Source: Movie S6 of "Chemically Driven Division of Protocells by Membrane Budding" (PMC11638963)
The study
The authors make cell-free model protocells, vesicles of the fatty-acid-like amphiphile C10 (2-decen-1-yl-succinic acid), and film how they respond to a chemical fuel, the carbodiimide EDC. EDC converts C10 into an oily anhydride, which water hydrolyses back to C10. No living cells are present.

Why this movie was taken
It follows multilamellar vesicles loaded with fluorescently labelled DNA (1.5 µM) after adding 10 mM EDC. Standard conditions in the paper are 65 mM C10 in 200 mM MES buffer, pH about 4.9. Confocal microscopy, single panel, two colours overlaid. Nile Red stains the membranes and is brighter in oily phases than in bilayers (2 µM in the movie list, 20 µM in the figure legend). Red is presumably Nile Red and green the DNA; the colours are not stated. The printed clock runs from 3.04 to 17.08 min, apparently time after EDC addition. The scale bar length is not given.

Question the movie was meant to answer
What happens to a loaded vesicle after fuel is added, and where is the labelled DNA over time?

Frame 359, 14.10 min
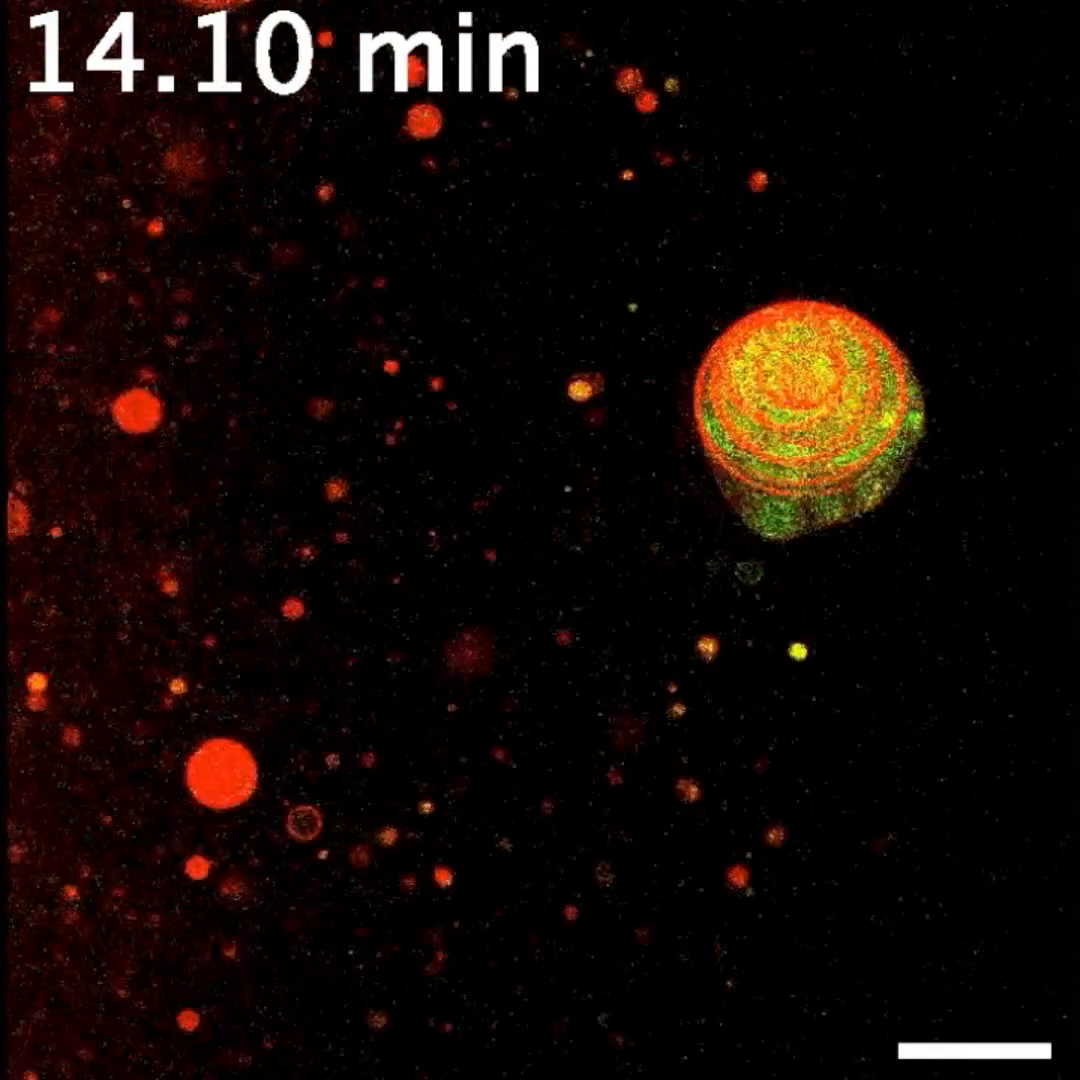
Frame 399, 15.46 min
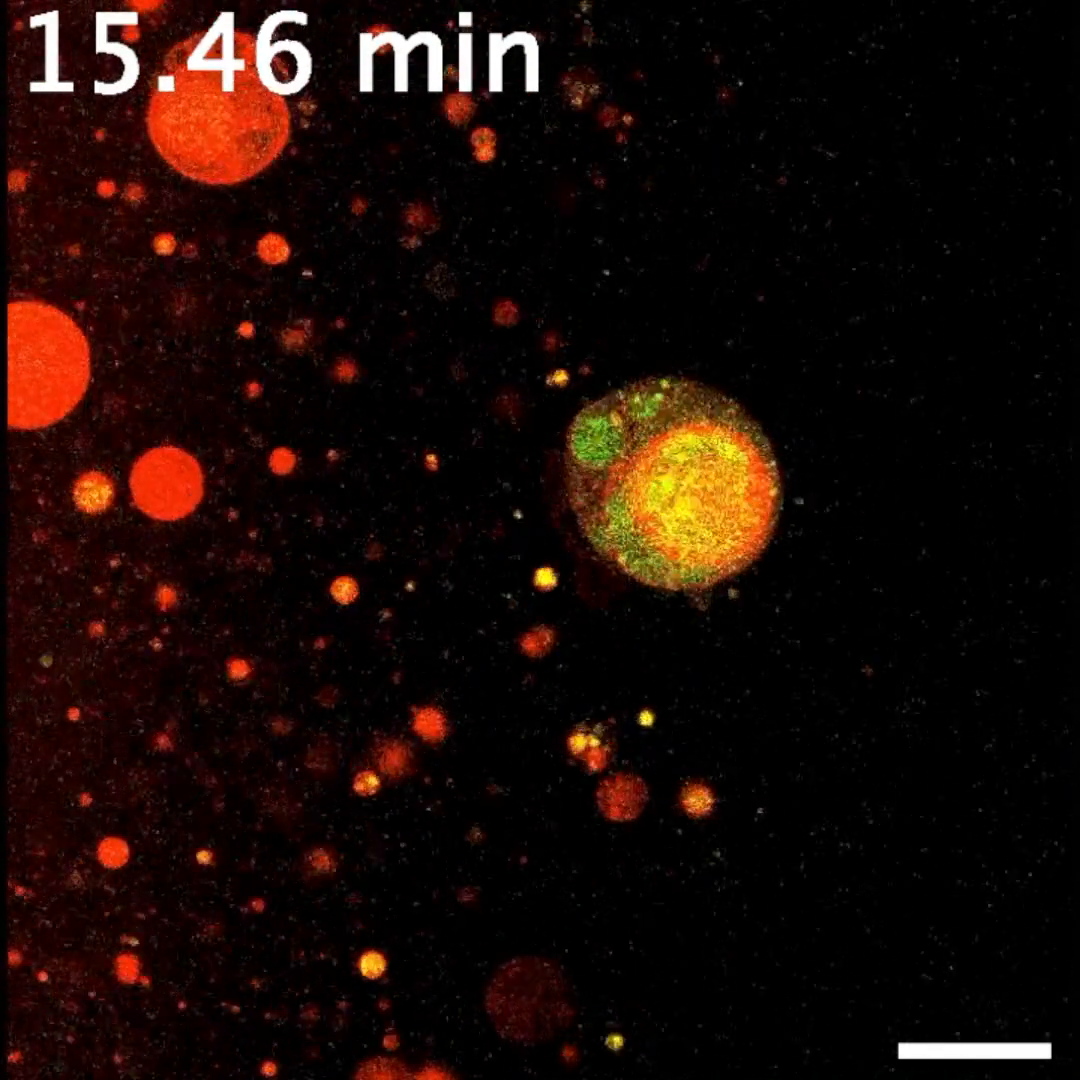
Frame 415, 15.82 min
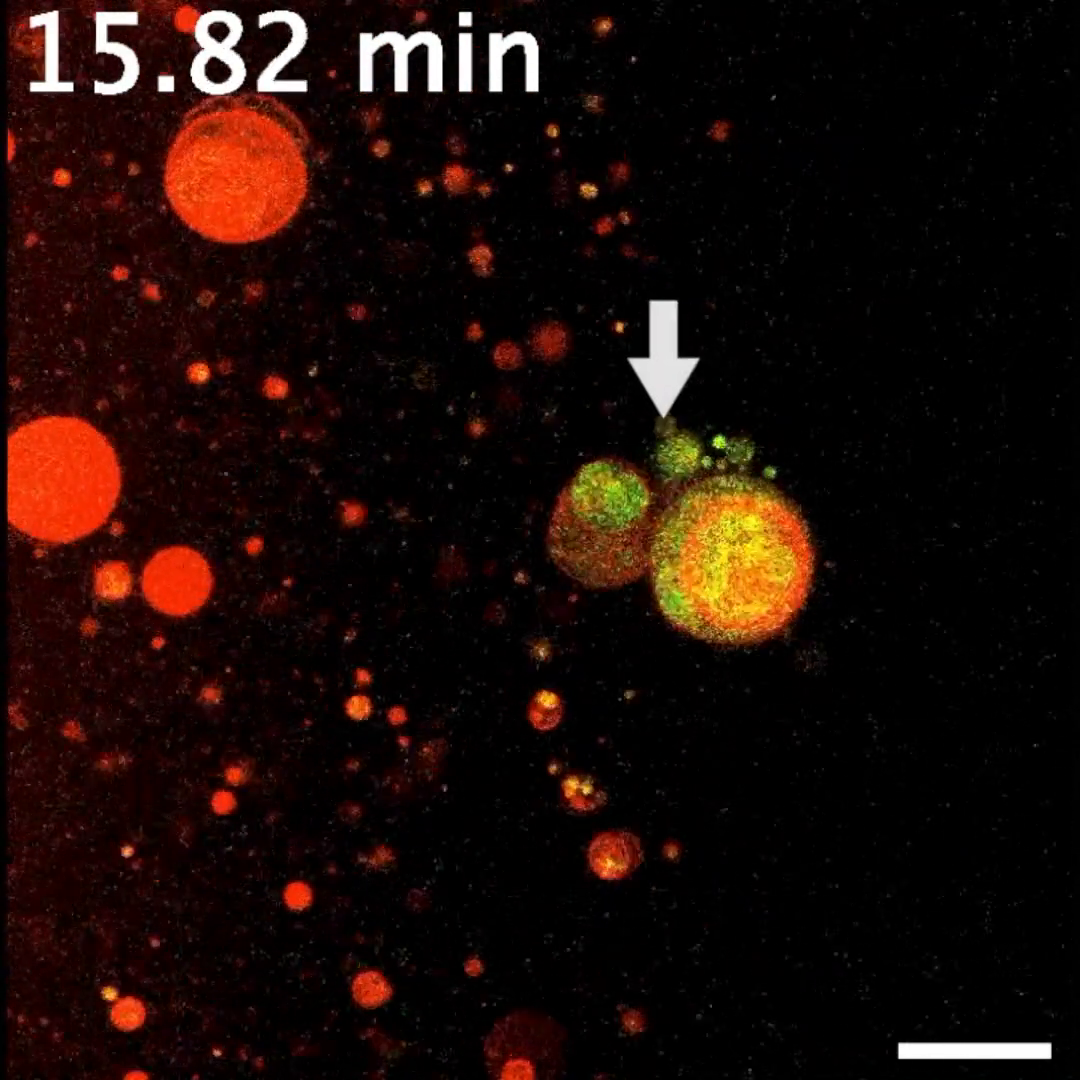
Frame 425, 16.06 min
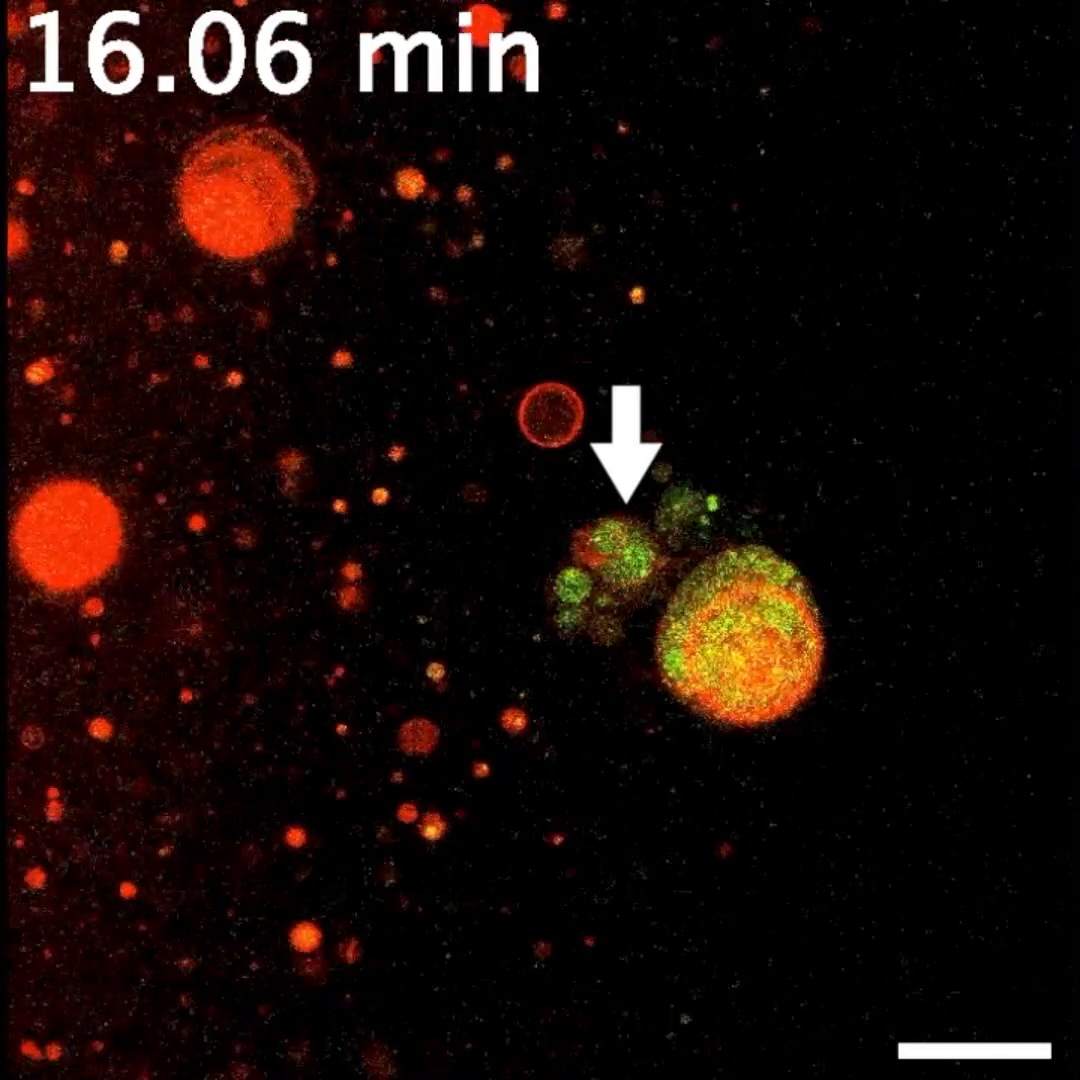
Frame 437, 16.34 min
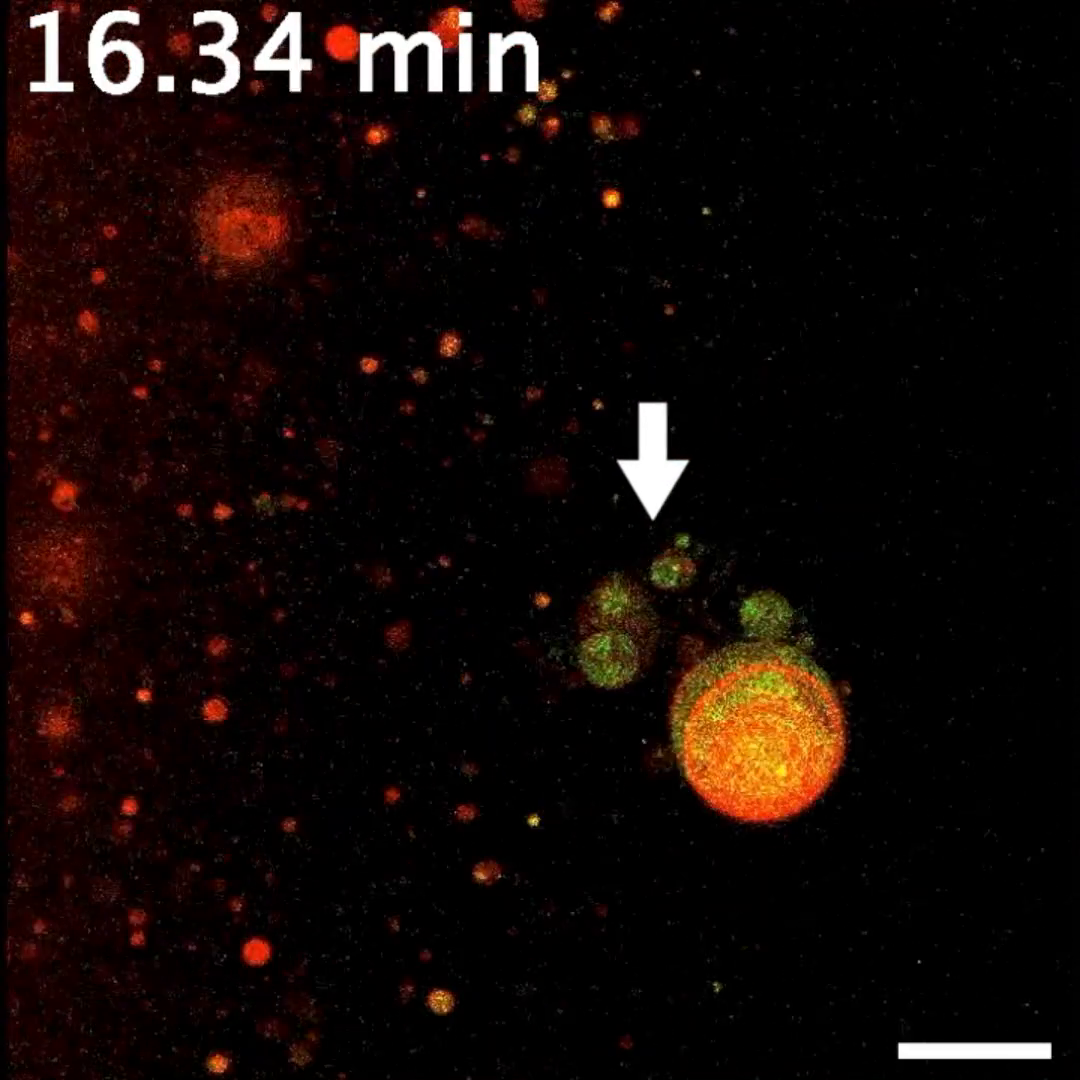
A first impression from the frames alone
The envelope opens within seconds and releases DNA-loaded inner compartments while the multilamellar stack survives. Seen: at 15.46 one near-round envelope holds the stack and several DNA-rich compartments. By 15.60 several DNA-carrying spheres lie outside it, and by 15.82 a thin-walled body with its own DNA compartment separates. The stack stays layered and loaded, and no DNA cloud appears. Inference: division occurs by unpacking (outer wall fails, inner vesicles go free), not by pinching a parent in two. Nested architecture would then set the number of offspring in advance and protect the cargo. The change takes under about 10 s after more than 12 min of fuelled chemistry, which suggests a threshold failure of the outer membrane. The cause (fuel, hydrolysis or flow) is not shown.

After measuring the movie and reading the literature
Outer skin opens and frees inner DNA vesicles
In one chemically fuelled model protocell, seen in a single optical plane, the outer envelope disappeared within about three seconds from around DNA-rich inner compartments, leaving DNA-carrying vesicles outside beside a surviving layered core.

Two decisive tests could not be run: no z-stack crosses the event and no movie lacks fuel. Everything here concerns one event in one vesicle.

The observation holds in the filmed plane. Until 15.54 min a near-round envelope encloses a layered core and several DNA-rich compartments. One clock step later, about 3 s, two main green spheres and smaller ones lie free beside the core. That step loses 4505 px of the former outline, about twice the largest loss in the preceding dozen, and solidity falls from 0.947 to 0.877. The clock and neighbours are continuous. Background objects matched across the step keep their size and brightness, so the field did not change focus. Part of the envelope persists at left and soon looks like a closed thin-walled body with DNA inside.

The best explanation is 'birthing': the envelope opens and inner vesicles are left outside. I give it about 0.68. The spheres appear near where compartments lay inside the envelope, and no outward growth is seen first. Three measurements count against it. The matched compartments are smaller before (38 and 29 px) than after (54 and 34 px); they moved 34 and 20 px after drift correction; and assembly brightness dips while the core section narrows at the same step. The assembly may have shifted in height, so spheres already outside could have come into plane (about 0.20). Slow outward budding, as the paper describes and as S3-S5 show for other vesicles, fits this step poorly (about 0.10).

The pore, resealing, tension threshold and role of fuel, flow or laser are untested. Preset offspring number is not supported, since more compartments appear later in the separated body. No DNA cloud was measured, but the paper's collapse control shows no obvious cloud either, so leakage of the dim envelope fluid remains possible.

The paper prints the moment just after the change as its '15 min' panel and says daughters 'slowly detached'. It omits the intact envelope seconds earlier, though it mentions budding 'inward and outward'. The movie does not show slow detachment at this step.

The kind of event is known: a review describes birthing of oleate vesicles on anhydride hydrolysis and pore-mediated expulsion in lipid vesicles, and Listeria L-forms free internal vesicles when the mother collapses. What is left is a possible new case: fuelled, multilamellar, DNA-loaded, core surviving. None of five other movies clearly repeats it. Fast z-stacks with and without EDC would decide.

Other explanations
1. Focus or roll: spheres already outside, above or below, come into plane as the assembly moves. About 0.20. For: spheres look larger and the assembly dips in both colours at this step; free green spheres exist earlier (frames 311, 327, 347-349); at 421 the assembly section changes while the background does not. Against: the envelope's outline itself goes and does not return in the following frames; field focus is steady.
2. Outward budding and slow detachment, the paper's account. About 0.10. For: S3-S5 show outward structures at this fuel level; necks could be out of plane. Against: no outward growth is seen before the change, and the change takes one step.
3. Splice or editing. About 0.02. Clock and neighbours are continuous; repeated frames occur only in the title, the 16.72 min freeze and the end.
Separate question, trigger: chemistry, flow and laser all remain possible; none was tested.

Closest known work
Nearest opened: PMC4390873 (passages read). It says oleic anhydride hydrolysis in oleate giant vesicles gives 'budding' and 'birthing' (an inclusion vesicle expelled from the mother), and that in DLPE/DPPC vesicles raised tension opens one pore, the inclusion leaves and the pore reseals. Same: anhydride hydrolysis and release of an inner vesicle. Left as new: a possible case in a carbodiimide-fuelled multilamellar C10 vesicle with labelled DNA, freeing more than one vesicle at once while the core stays; one event.
PMC3368840 (passages read): Listeria L-forms release intact internal vesicles when the mother collapses. Same outcome; living cells, and the mother collapses.
Search only, not opened: PMC8607435 (thermal membrane-to-oil transition, reshuffled daughters), PMC6336860 and PMC9224789 (budding and division).

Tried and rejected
Blob counting by green/red ratio was unstable, so no offspring count is claimed. Half-maximum sizes did not confirm sphere identity. Integrated DNA varies with height, so retention cannot be quantified. The DNA-cloud test found nothing but has no visible positive case. The background focus test shows no field-wide jump at 405 and does detect 417, but misses the assembly-only change at 421. Angular profiles depend on a hand-set centre. Earlier openings in S6 could not be separated from focus shifts. No clear repeat in S1, S3-S5 or S7.

